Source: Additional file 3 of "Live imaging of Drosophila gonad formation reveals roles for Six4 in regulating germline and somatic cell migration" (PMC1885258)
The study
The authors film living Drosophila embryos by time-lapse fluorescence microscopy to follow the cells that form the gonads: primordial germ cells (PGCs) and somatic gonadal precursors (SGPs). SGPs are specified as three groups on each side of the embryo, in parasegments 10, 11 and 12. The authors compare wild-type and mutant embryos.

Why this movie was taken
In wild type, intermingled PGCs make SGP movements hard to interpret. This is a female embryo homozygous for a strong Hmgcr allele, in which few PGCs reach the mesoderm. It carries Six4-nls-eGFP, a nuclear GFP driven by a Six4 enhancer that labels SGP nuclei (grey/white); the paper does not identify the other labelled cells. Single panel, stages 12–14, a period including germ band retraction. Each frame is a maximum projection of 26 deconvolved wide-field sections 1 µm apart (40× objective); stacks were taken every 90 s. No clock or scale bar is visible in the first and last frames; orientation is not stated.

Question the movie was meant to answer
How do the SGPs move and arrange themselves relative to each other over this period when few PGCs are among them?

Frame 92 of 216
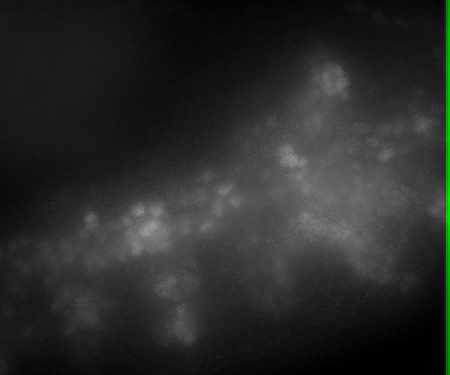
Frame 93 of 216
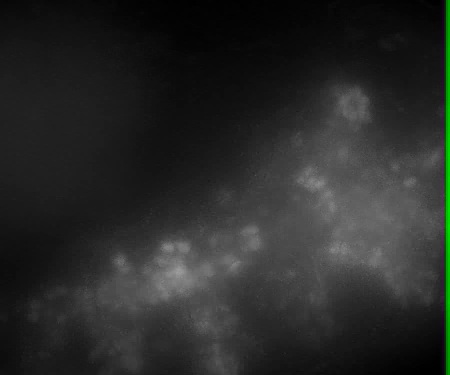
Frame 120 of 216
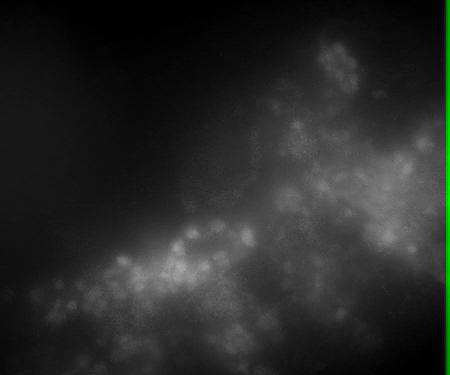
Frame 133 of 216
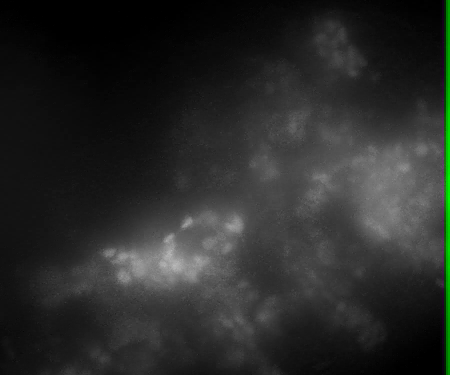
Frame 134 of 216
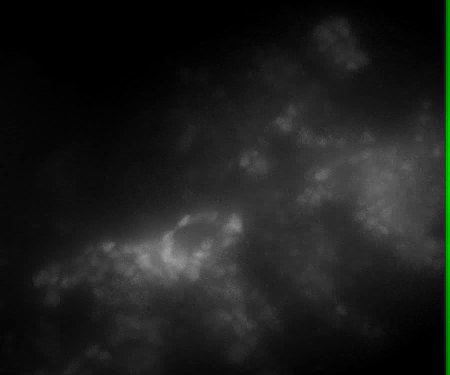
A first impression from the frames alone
The loop seems to form across the junction of two groups, and its anterior rim nuclei change from round to slender. Seen: the two round nuclei on the dorsal side of the dense cluster (frames 80-99) appear to become the slender oblique nuclei lining the anterior-dorsal rim (frames 123-148). The paired nuclei of the posterior scatter become the loop's tip. The dim centre therefore lies between material from both groups. Inference: SGPs of neighbouring groups may meet by extending round a shared space or unlabelled cell, flattening as they do, with that object acting as a bridge. Nuclei turning edge-on remains an alternative, though the slender shape persists through several focus changes.

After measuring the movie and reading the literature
Gonad precursor nuclei line a dark gap
In one fly embryo with few germ cells, nuclei from two neighbouring groups of gonad cells come to surround a dark gap, and the two nuclei followed there look slimmer with time, but the film cannot show whether they change shape or merely turn edge-on, or whether the gap is a germ cell.

What cannot be tested comes first: nothing in this movie labels germ cells or membranes, and only projections are available. What fills the gap and whether nuclei flatten therefore stay open.

The fly gonad forms when three groups of somatic gonadal precursors (SGPs) on each side join and wrap the germ cells. Here SGP nuclei are seen in one Hmgcr mutant in which few germ cells arrive.

The observation holds. A dense cluster and a posterior scatter are separate at frames 76-80. The scatter opens into two rows flanking a cleft; by about frame 100 the cluster closes its front and two posterior nuclei form its tip. Arrows in Fig 2B mark them as the second and third groups, so the loop spans PS11 and PS12 (inferred from arrow order). Two round nuclei on the cluster's dorsal edge can be followed onto the rim; before the field jump at frame 92 this rests on the eye. Both, 2 of 2, become slimmer in projection: aspect ratio 1.3 to 2.3 and 1.3 to 1.9, against about 1.4 elsewhere. The second is only modestly beyond ordinary nuclei, and the change reverses at times. Of 22 elongated rim nucleus-frames, 59% lie within 30 degrees of the tangent, against 30% in a control region.

The arrangement is not special to this embryo. In one wild-type female, a single section shows slender nuclei bent round dark holes (median 17 degrees from the tangent, 21 nucleus-frames). In one Six4 mutant a ring forms from PS11 and PS12 (21 degrees, only 6 nucleus-frames), printed in Fig 4. The source says few PGCs, not none, reach the mesoderm in Hmgcr mutants, and SGPs are known to encapsulate germ cells. One or a few leftover germ cells are the likeliest content (about 60%). A gap between clusters remains possible: the hole starts as an open slit and later fills or is covered.

Two parts of the interpretation are weak. The clearer nucleus keeps its length while only its width shrinks, as expected of a disc turning edge-on; the other is longer for a time, but its fits are contaminated. And a bridge is not needed: clusters merge and compact without germ cells in oskar embryos, and these two were already neighbours. A dim-centred ring inside the posterior group at frames 53-67 also suggests the dark object may first have belonged there.

The source does not describe this loop, and the nearest paper opened, PMC3530444, measured SGP outlines, not rim nuclei. This is a small new instance of known ensheathment.

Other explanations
1. Disc-like nuclei turning edge-on, shape unchanged (about 55% as cause of the slimming, v about 30% real flattening; either can go with the germ-cell explanation). For: L keeps its major axis (about 11 px) while the minor axis falls, whereas flattening at constant volume should lengthen it; the shape reverses; slender nuclei already occur at frames 41-56 here and in wild type at frames 4-10. Against: R's major axis is longer at 130-136 (15.0 px) than at 80-92 (10.8), though its fits are contaminated by a neighbour and it falls to 10.5 by 142-148.
2. Fluid gap or unlabelled somatic tissue between clusters (about 30%). For: begins as an open slit at the junction, no PGC label, fades later. Against: rounded persistent outline, tangential nuclei and likeness to wild-type holes.
3. Focus, deconvolution or projection artefact (under 10% for the whole change). For: brightness steps at 133/134 and 137/138 and noisy frames about 142-144 lie inside the slender period. Against: slenderness begins by 130 and spans them; control nuclei do not change.
4. Mistaken identity of the pair (about 10% after frame 93, about 20% before). For: tracker merging before 93. Against: the continuous frame series from 91.

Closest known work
Nearest: PMC3530444 (Sano et al. 2012, Enabled; opened). Live SGP imaging: broad protrusions at early stage 13 possibly serving the first merger of clusters, then thin protrusions encapsulating PGCs; SGP circularity and angle to the gonad axis measured; merger and compaction normal without PGCs. Same: SGPs wrap PGCs and change shape and orientation as the gonad forms. Differs: cell outlines not nuclei, wild-type PGC number, and SGPs become rounder with compaction, not flatter. What is left as new: two SGP nuclei followed onto the rim of one gap between two clusters in a PGC-poor embryo.
PMC5127561 (rib and lola; passages opened): SGP clusters fuse and ensheath PGCs from stage 13; fusion and compaction do not need PGCs. No nuclear shape.
PMC1885258 (source; opened): Fig 4 ring from PS11 and PS12.
PMC12264712 (six4-nlsRFP; keyword passages only): nuclear marker for tracking SGPs live; nothing on rim nuclei in those passages.
PMC3772052 (shifted/hmgcr; keyword passages only): germ cell migration.

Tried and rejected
Automatic hole fitting failed (centres off the hole at 120 and 126, diameters capped by the search radius), so no hole size or comparison with germ-cell size is claimed; there is no scale bar. Independent tracking before frame 92 merged L and R. The claim that the gap arises only at the junction is neither shown nor excluded: a dim-centred ring in the posterior scatter at 53-67 goes against it, weak contrast until 97 goes for it. Field-wide focus change was tested with control nuclei and rejected. Steady flattening rejected: the shape reverses. Searches on agametic gonads, nuclear flattening and Hmgcr remnants gave no report of rim nuclear shape; the search covers open titles and abstracts only.

